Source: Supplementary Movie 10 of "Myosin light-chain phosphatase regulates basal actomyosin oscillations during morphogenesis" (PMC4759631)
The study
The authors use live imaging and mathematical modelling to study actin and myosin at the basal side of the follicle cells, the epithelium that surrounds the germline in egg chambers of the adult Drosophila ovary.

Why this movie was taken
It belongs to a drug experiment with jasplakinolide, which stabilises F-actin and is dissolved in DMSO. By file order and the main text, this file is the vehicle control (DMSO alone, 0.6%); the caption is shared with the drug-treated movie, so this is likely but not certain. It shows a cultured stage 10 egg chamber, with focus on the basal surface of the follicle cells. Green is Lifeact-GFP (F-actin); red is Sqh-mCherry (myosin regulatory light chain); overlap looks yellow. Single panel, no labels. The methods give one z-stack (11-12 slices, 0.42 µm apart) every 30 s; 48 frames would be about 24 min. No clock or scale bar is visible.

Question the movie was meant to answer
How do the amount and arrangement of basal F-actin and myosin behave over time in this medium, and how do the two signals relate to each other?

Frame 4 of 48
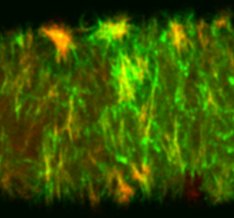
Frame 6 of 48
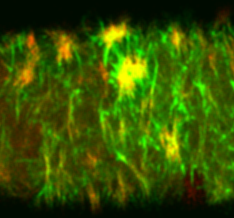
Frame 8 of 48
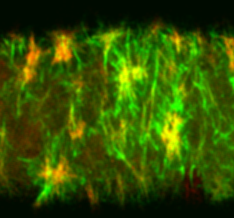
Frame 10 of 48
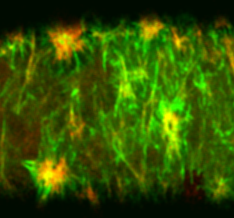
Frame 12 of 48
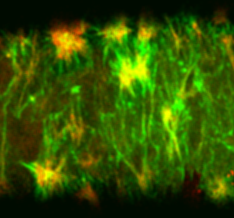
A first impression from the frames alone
Two neighbouring contraction sites share six pulse onsets but not their durations. Seen: both sites gain Lifeact and Sqh together around frames 4-6, 12-13, 19-21, 26-27, 37-38 and 45-46. The flank site often releases first, for example by frame 39-40 while the middle mass is still dense. Most other sites are out of phase. Known: basal pulses in this epithelium are described as asynchronous between cells. Inference: a common trigger with separate off-switches would give shared onset and unequal release. Candidates are mechanical pulling, filopodial contact, or one cell holding two networks. In frame 23 Lifeact-rich strands bridge the two sites while both relax, so a physical link is possible.

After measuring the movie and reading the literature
Two pulsing sites share timing, possibly by chance
Two neighbouring contraction sites in one fly egg chamber switch on within about half a minute of each other six times in a row, but neighbours in general show no significant extra synchrony, so a shared trigger is not shown.

The deciding tests, a membrane marker and cutting the strands, cannot be run on this movie, so cause is untested. What can be tested, neighbours against distant pairs, gives no significant support for a general common trigger.

Follicle cells at stage 10 gather and release basal actin and myosin every few minutes. A review I opened calls these contractions non-synchronous and says coupling of neighbours is unsettled. The first reader noticed two neighbouring sites that seem to start together but stop separately.

The shared starts are real: 6 of 6 myosin half-rises fall within 1.1 frames, the last one interpolated by hand. Both channels agree (r 0.64 and 0.71). It is not bleed-through: the signal between the sites is anticorrelated with the middle one, and normalising for overall red leaves r 0.61.

The unequal endings are weaker: clear in 2 of 5 pulses by half-height width and mixed by an area-based width. Green saturation makes the middle mass look persistent. The reader also left out a compact focus beside the flank site that is bright in frames 24-26, when both sites are relaxed.

If neighbours were generally coupled they should coincide more than distant sites. The excess is not significant here (p 0.21) or in two other control chambers (p 0.47 and 0.55 over comparable windows). Some distant pairs correlate as strongly, and 1 of 106 in Movie 4 shares five of five onsets. Oscillators with the same four-minute period that start in phase can stay near it; reordering the flank site's intervals matches as tightly in 17 of 120 orders.

Several results go against chance. With stricter detection no distant pair of 222 reached 0.8 coincidence, against 1 of 67 neighbours, this pair, and the distant Movie 4 pair falls to 0.73 over the whole movie. Phase locking is slightly higher among neighbours in all three chambers, untested. A third adjacent site keeps a two-thirds-cycle offset for four cycles before drifting. Neighbour pairs are few, so weak coupling is not excluded. Strands lie between the sites, and filopodia anchoring in neighbours are published. One cell with two networks is also possible, although the 45-pixel spacing exceeds the typical 35.

The source passages, Figs 5, 7 and 8 and the searched supplement contain no comparison between cells. My reading is a true coincidence in one pair, best explained as chance among similar independent oscillators (about 60%, a judgement).

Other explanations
1. Real local coupling of M and F (mechanical, filopodial or signalling), about 17%. For: 6 of 6 onsets close; the only complete match in its movie; strands; F2 at phase 0.61-0.72 of M's cycle for four cycles; filopodia entering neighbours are published (PMC7174421). Against: no significant neighbour excess in three chambers; leader alternates; F2 loses the relation after about frame 34.
2. One cell holding two networks, about 13%. For: no membrane marker; shared onset would follow at once. Against: separation of 45 px exceeds the median nearest-neighbour spacing of sites, 35 px, with a negatively correlated gap. Neither excludes it.
3. Similar period from similar cell state (M, F, F2 lie in the Lifeact-bright patch), without coupling, about 8% as a distinct cause; it also feeds the best explanation. Not tested.
4. Artefact (bleed, focus flicker, drift), about 2%: gap anticorrelated, F2 out of phase with both, result survives global normalisation.
5. Separate off-switches (a claim about endings, outside the sum): not needed. Widths agree within 0.2 frame in 3 of 5 pulses, the measure matters, and F lies on the curved flank with weaker signal.

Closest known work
Nearest: PMC7961075 (opened, passages), a review: contractions are non-synchronous between cells (citing He et al. 2010), and it is 'still not clear whether oscillations of neighboring cells are coupled one another'. Same tissue and question. Left as new: one pair with 6 close onsets, and a small neighbour-v-distant comparison that shows no significant excess in three chambers.
PMC7174421 (opened, passages): filopodia from basal F-actin penetrate neighbours and act as mechanical anchors; Discussion mentions Myo-II phase waves along the egg chamber as future work. A possible link; no pairwise pulse timing in the passages read.
PMC5865161 (opened, passages): basal oscillation as a ROCK/phosphatase oscillator flowing from junction to medial cortex, within one cell.
PMC4445457 (opened, passages): neighbouring pulses coordinated in the ventral furrow; apical, another tissue.
PMC5399299, PMC11001887, PMC7263567 (opened, passages): adhesion, later pulses, integrins; no neighbour pulse-phase result in the passages read.
He et al. 2010 was not opened; known only through the review.

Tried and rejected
Rejected as causes: bleed-through (spatial correlation profile), global flicker or bleaching, repeated frames, ROI placement. Whole-frame registration gave unstable shifts (up to 111 px in one frame), so drift was judged by eye with fixed ROIs. Automatic onset detection on Lifeact merged F's pulses 3 and 4, so onsets rest on Sqh. S11 could not be used: no regular period, and the first onset script failed there. Onset results depend on detection settings: strict settings gave no distant pair at 0.8, looser ones gave distant pairs at 1.0; both are reported. No permutation test was run on phase locking (PLV). The simulated single-pair p of 0.01 was not accepted because the pair was selected after viewing.

